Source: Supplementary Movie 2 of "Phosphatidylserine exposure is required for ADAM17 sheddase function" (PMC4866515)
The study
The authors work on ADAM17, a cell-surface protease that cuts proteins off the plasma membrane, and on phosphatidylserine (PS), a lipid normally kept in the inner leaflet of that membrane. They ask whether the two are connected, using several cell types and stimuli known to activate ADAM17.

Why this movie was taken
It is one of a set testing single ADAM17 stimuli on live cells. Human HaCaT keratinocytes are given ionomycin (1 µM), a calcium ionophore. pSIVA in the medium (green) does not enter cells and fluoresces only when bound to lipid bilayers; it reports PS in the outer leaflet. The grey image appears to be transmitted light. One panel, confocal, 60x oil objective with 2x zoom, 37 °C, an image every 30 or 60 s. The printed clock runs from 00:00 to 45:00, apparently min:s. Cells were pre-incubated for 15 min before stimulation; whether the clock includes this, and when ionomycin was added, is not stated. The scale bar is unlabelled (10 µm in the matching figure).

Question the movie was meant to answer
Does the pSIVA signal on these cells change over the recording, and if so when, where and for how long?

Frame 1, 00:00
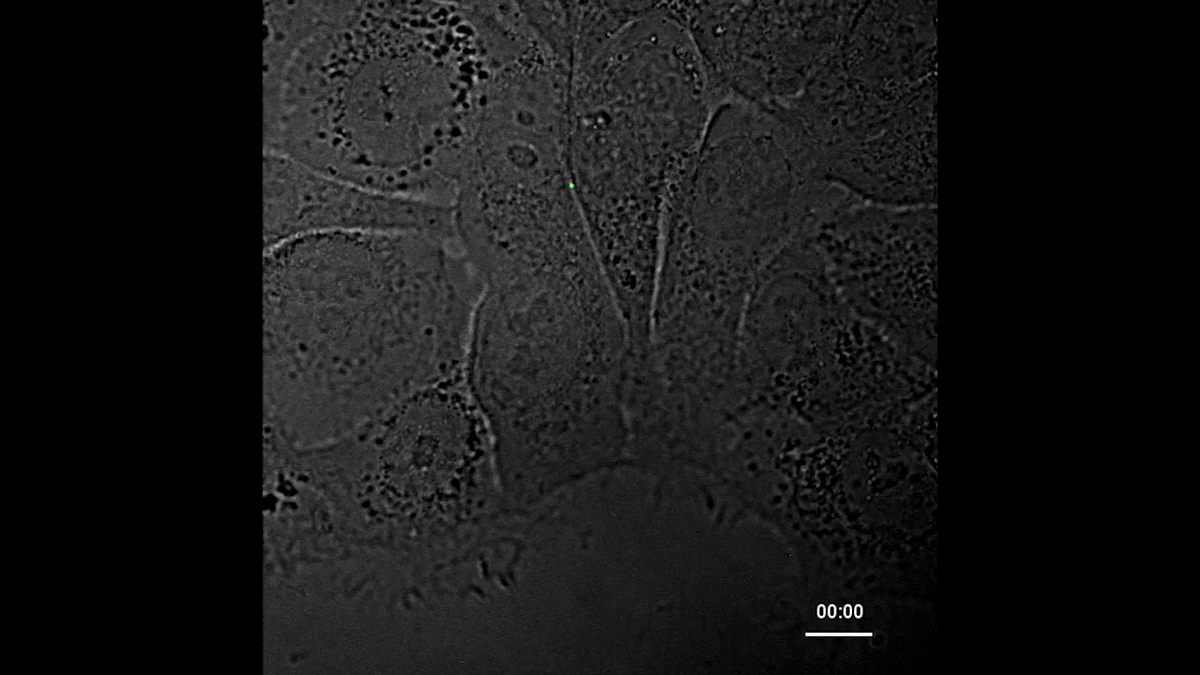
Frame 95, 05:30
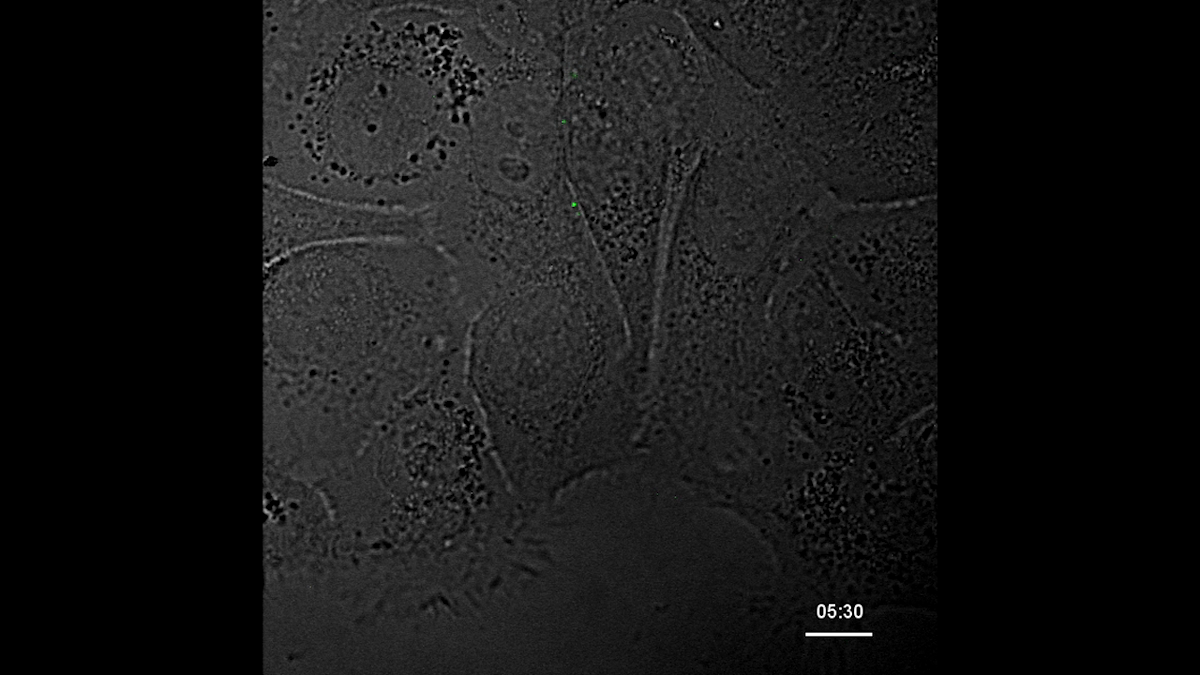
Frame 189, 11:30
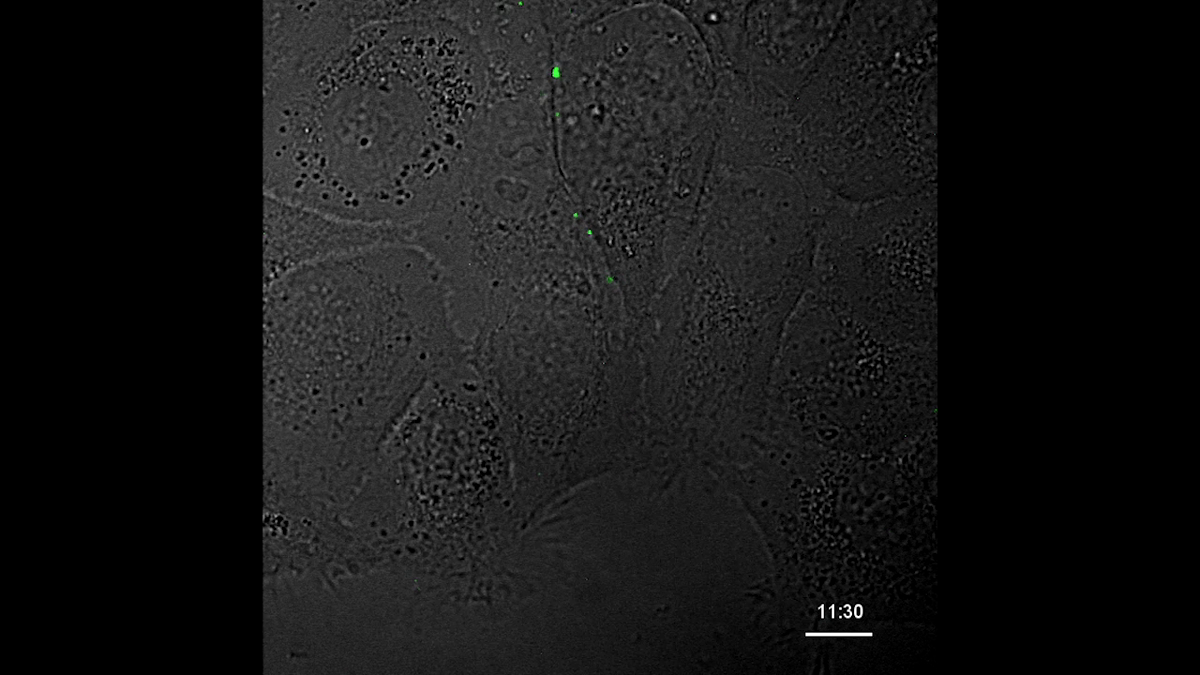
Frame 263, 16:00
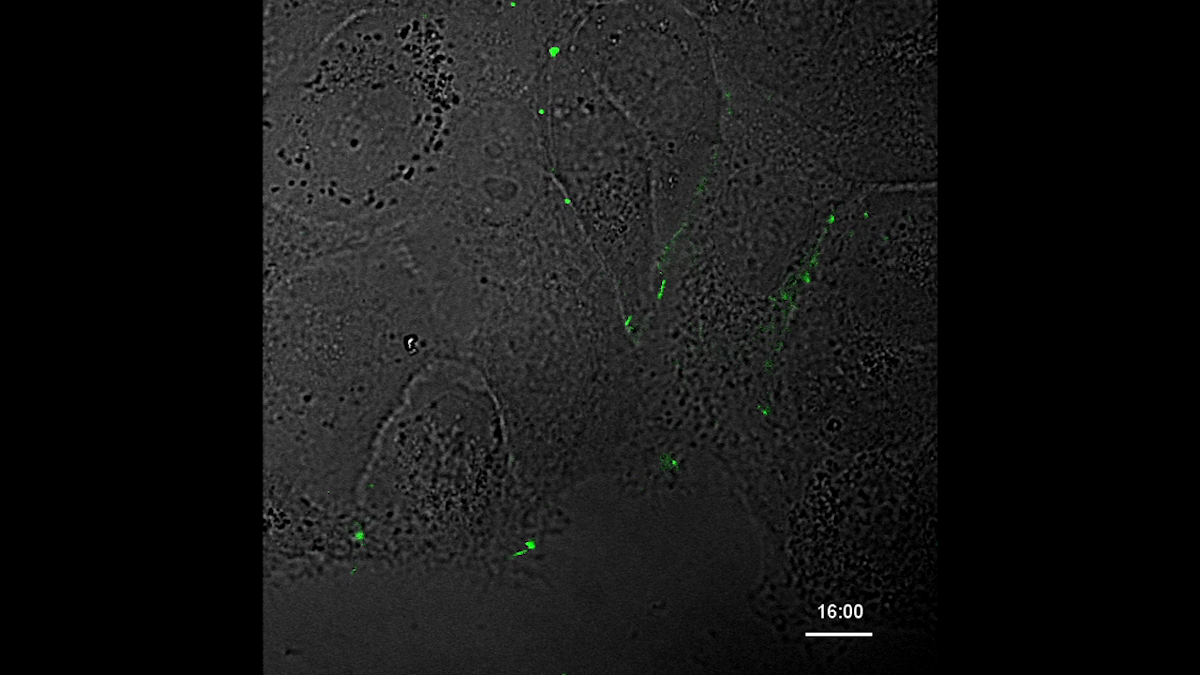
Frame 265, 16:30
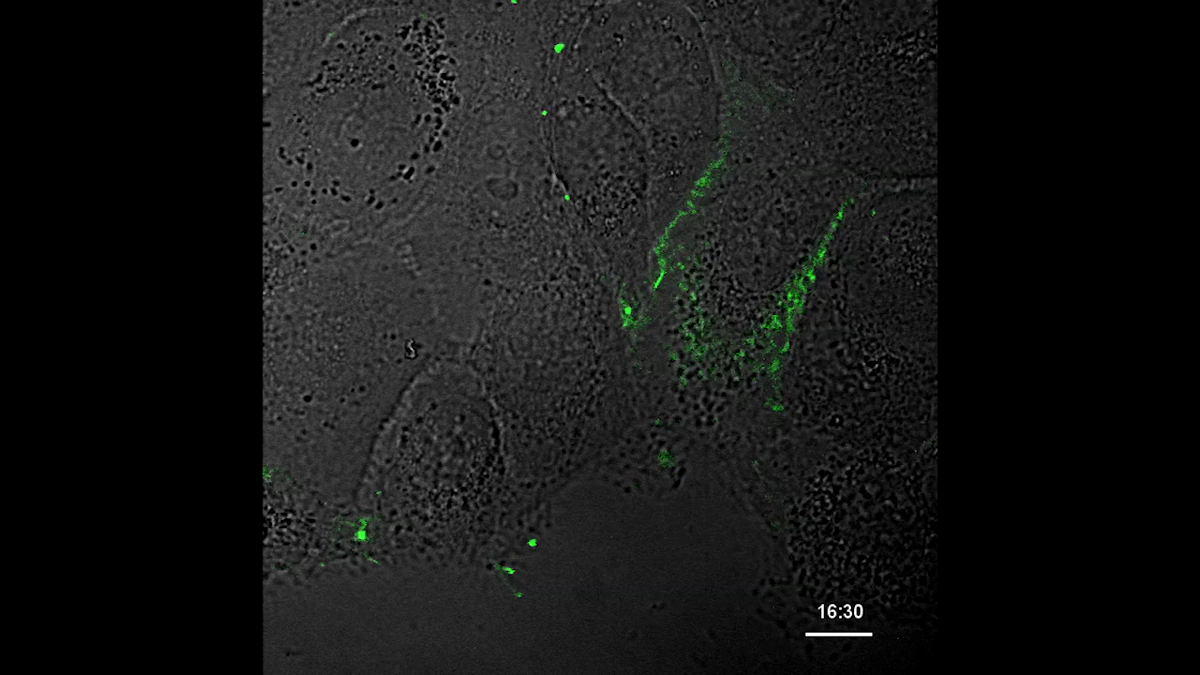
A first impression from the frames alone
The cells that end up with PS rims appear to be those already rich in dark granules or strongly textured before stimulation. Frames: before 15:00, the upper-left, dome-shaped and lower-left cells carry conspicuous dark granules, and the right-hand and lower-right cells look dark and coarsely textured. These are the cells that later gain long pSIVA rims or margins. The flat, smoother cells (large left-middle cell, lower-central cell, paired-nucleolus cell, upper-central cell) gain at most weak patches. Inference: the granules could be lipid droplets or lysosome-related bodies marking a metabolic, stressed or more differentiated state with more scramblase or a higher calcium response. These cells may also simply be thicker, with steeper sides that give stronger edge signal in a confocal slice. The background offers no explanation for why some cells respond strongly. The sample is about ten cells and the correlation was judged by eye.

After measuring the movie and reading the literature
Grainy keratinocytes: a brief, unproven lead in PS
In one ionomycin-treated field, cells that looked grainy beforehand had brighter PS edges than smooth cells 4-6 minutes after the drug on the edges belonging to one outlined cell (7 v 5 cells), but the difference was gone by the end, did not appear on whole-cell measurements, and was not repeated in the one comparable movie.

The missing tests come first: granules could not be graded blind, there is no z-stack and no stain for granules, calcium or scramblase, and only one other movie uses the same cells. The idea that granules mark a more PS-competent cell state is therefore untested.

Ionomycin arrives at about clock 15:00 (Fig. 1b); PS rims grow from 16:00. The reader said the cells that end up with rims are those already grainy. Its five grainy cells are brighter than its four smooth ones from 19:00 on, with p 0.06-0.19.

Counting all 13 outlined cells gives a mixed answer. On whole perimeters, 8 grainy cells have somewhat higher medians than 5 smooth ones from 19:00, without significance, and computed granularity does not track rim brightness (rho -0.10 to 0.25). Much of each perimeter is shared, however. On edges belonging to one outlined cell only, 7 grainy cells are clearly brighter than 5 smooth cells at 19:00 and 21:00 (AUC 0.97), robust to moving the outlines and to removing the free colony edge. Correcting for seven time points leaves p=0.028. I missed this in my first report and have withdrawn its verdict. The result remains exploratory: I graded and outlined the cells unblinded, partly following the green, and many tests were run.

It is also brief. Earlier and later time points show no significant difference, and by 45:00 the AUC is 0.60. So the wording 'end up with' is not supported. By then contact with the cell-free gap separates cells best (AUC 0.97). Exceptions remain: the grainy triangular cell stays dim and fades, the smoother central-right cell is among the first to light up, and the grainiest cell at upper left starts late.

In the melittin HaCaT movie, 9 grainy and 2 smooth cells do not differ (AUC 0.50-0.67, permutation p=0.89), but two smooth cells make that a weak test; the free edge is the better predictor there.

The paper, in what I read, does not discuss which cells respond; Figs 1a, 1b and 2c show uneven rims, and Figs 1a and 2c show colony-edge signal. Searches found no precedent.

Verdict: uneven PS exposure is real. A short-lived early lead of grainy cells is seen in 7 v 5 cells of one field. Its cause is unknown; chance, grading bias and cell shape are all likelier than granule biology.

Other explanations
1. Selection and outline bias (about 45%). For: unblinded classes, outlines that partly followed green, 13 cells, computed granularity null. Against: jitter and window changes keep the 19:00-21:00 result.

2. Cell height/optical section (about 35%). For: grainy cells such as G and A have outlines suggesting raised cells; the transmitted image changes after IO, nuclei becoming visible. Would make an edge signal without more PS. Against/untestable: one plane; grainy C2 is dim.

3. Free edge, overlapping with 2: strong late in Movie 2 (AUC up to 0.97) and in Movie 1 (up to 1.0); Fig. 1a at 10 min and Fig. 2c show the same look. Does not account for 19:00-21:00.

4. Granular state with more scramblase or calcium (about 12%). For: the early contrast. Against: no end-point difference, counterexamples C2 and D, no repeat. No marker measured.

5. Cells already leaking: no outlined cell shows a rim before 15:00; only puncta near B, C1 and C2. Unlikely.

6. Shaded right side inflates normalised texture in I-L. Counting K and L as smooth keeps p=0.048 and 0.010, so it does not explain the early contrast.

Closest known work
Nearest opened: PMC4866515 itself - same movie, whole-field PS area, no per-cell predictor. What would be left as new is only the early granule-class contrast, which is unproven. 
PMC6345885 (opened by keyword): ionophore-activated TMEM16F in Jurkat cells gives scrambling and membrane expansion; lysosomes listed as one possible membrane source, unresolved. Same kind of stimulus; other cell type, no pre-stimulus granule predictor seen. 
PMC8879676 (opened by keyword, no match): anoctamins and ADAM10/17 shedding; abstract only used. 
PMC13738708 (opened by keyword, no match): endothelial calcium and PS exposure uncoupled in injury, from the abstract. 
Not opened: PMC7764620 (lysosomal exocytosis review). Seven title/abstract searches found no match, which is weak evidence of absence.

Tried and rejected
My first report called the association not real. The recheck found I had not tested eye classes on unshared edges; that test favours the reader at 19:00-21:00, so I withdraw that verdict. Computed granularity scores: no significant link except the deliberately favourable edge assignment at 19:00. 'Free edge explains it all': rejected for 19:00-21:00. Onset order: smooth D with grainy I and H first, grainy A among the last. Shared-border classes: smooth-smooth dim late but bright at 16:30-17:30, with D-E bright throughout 19:00-21:00. In Movie 1 the single smooth-smooth border was brighter than the rich-rich median at every time. Rim measure separates visibly bright G, H from B, C1, so it can see a case. First image script stopped at its third window on a missing frame, rerun in a check.

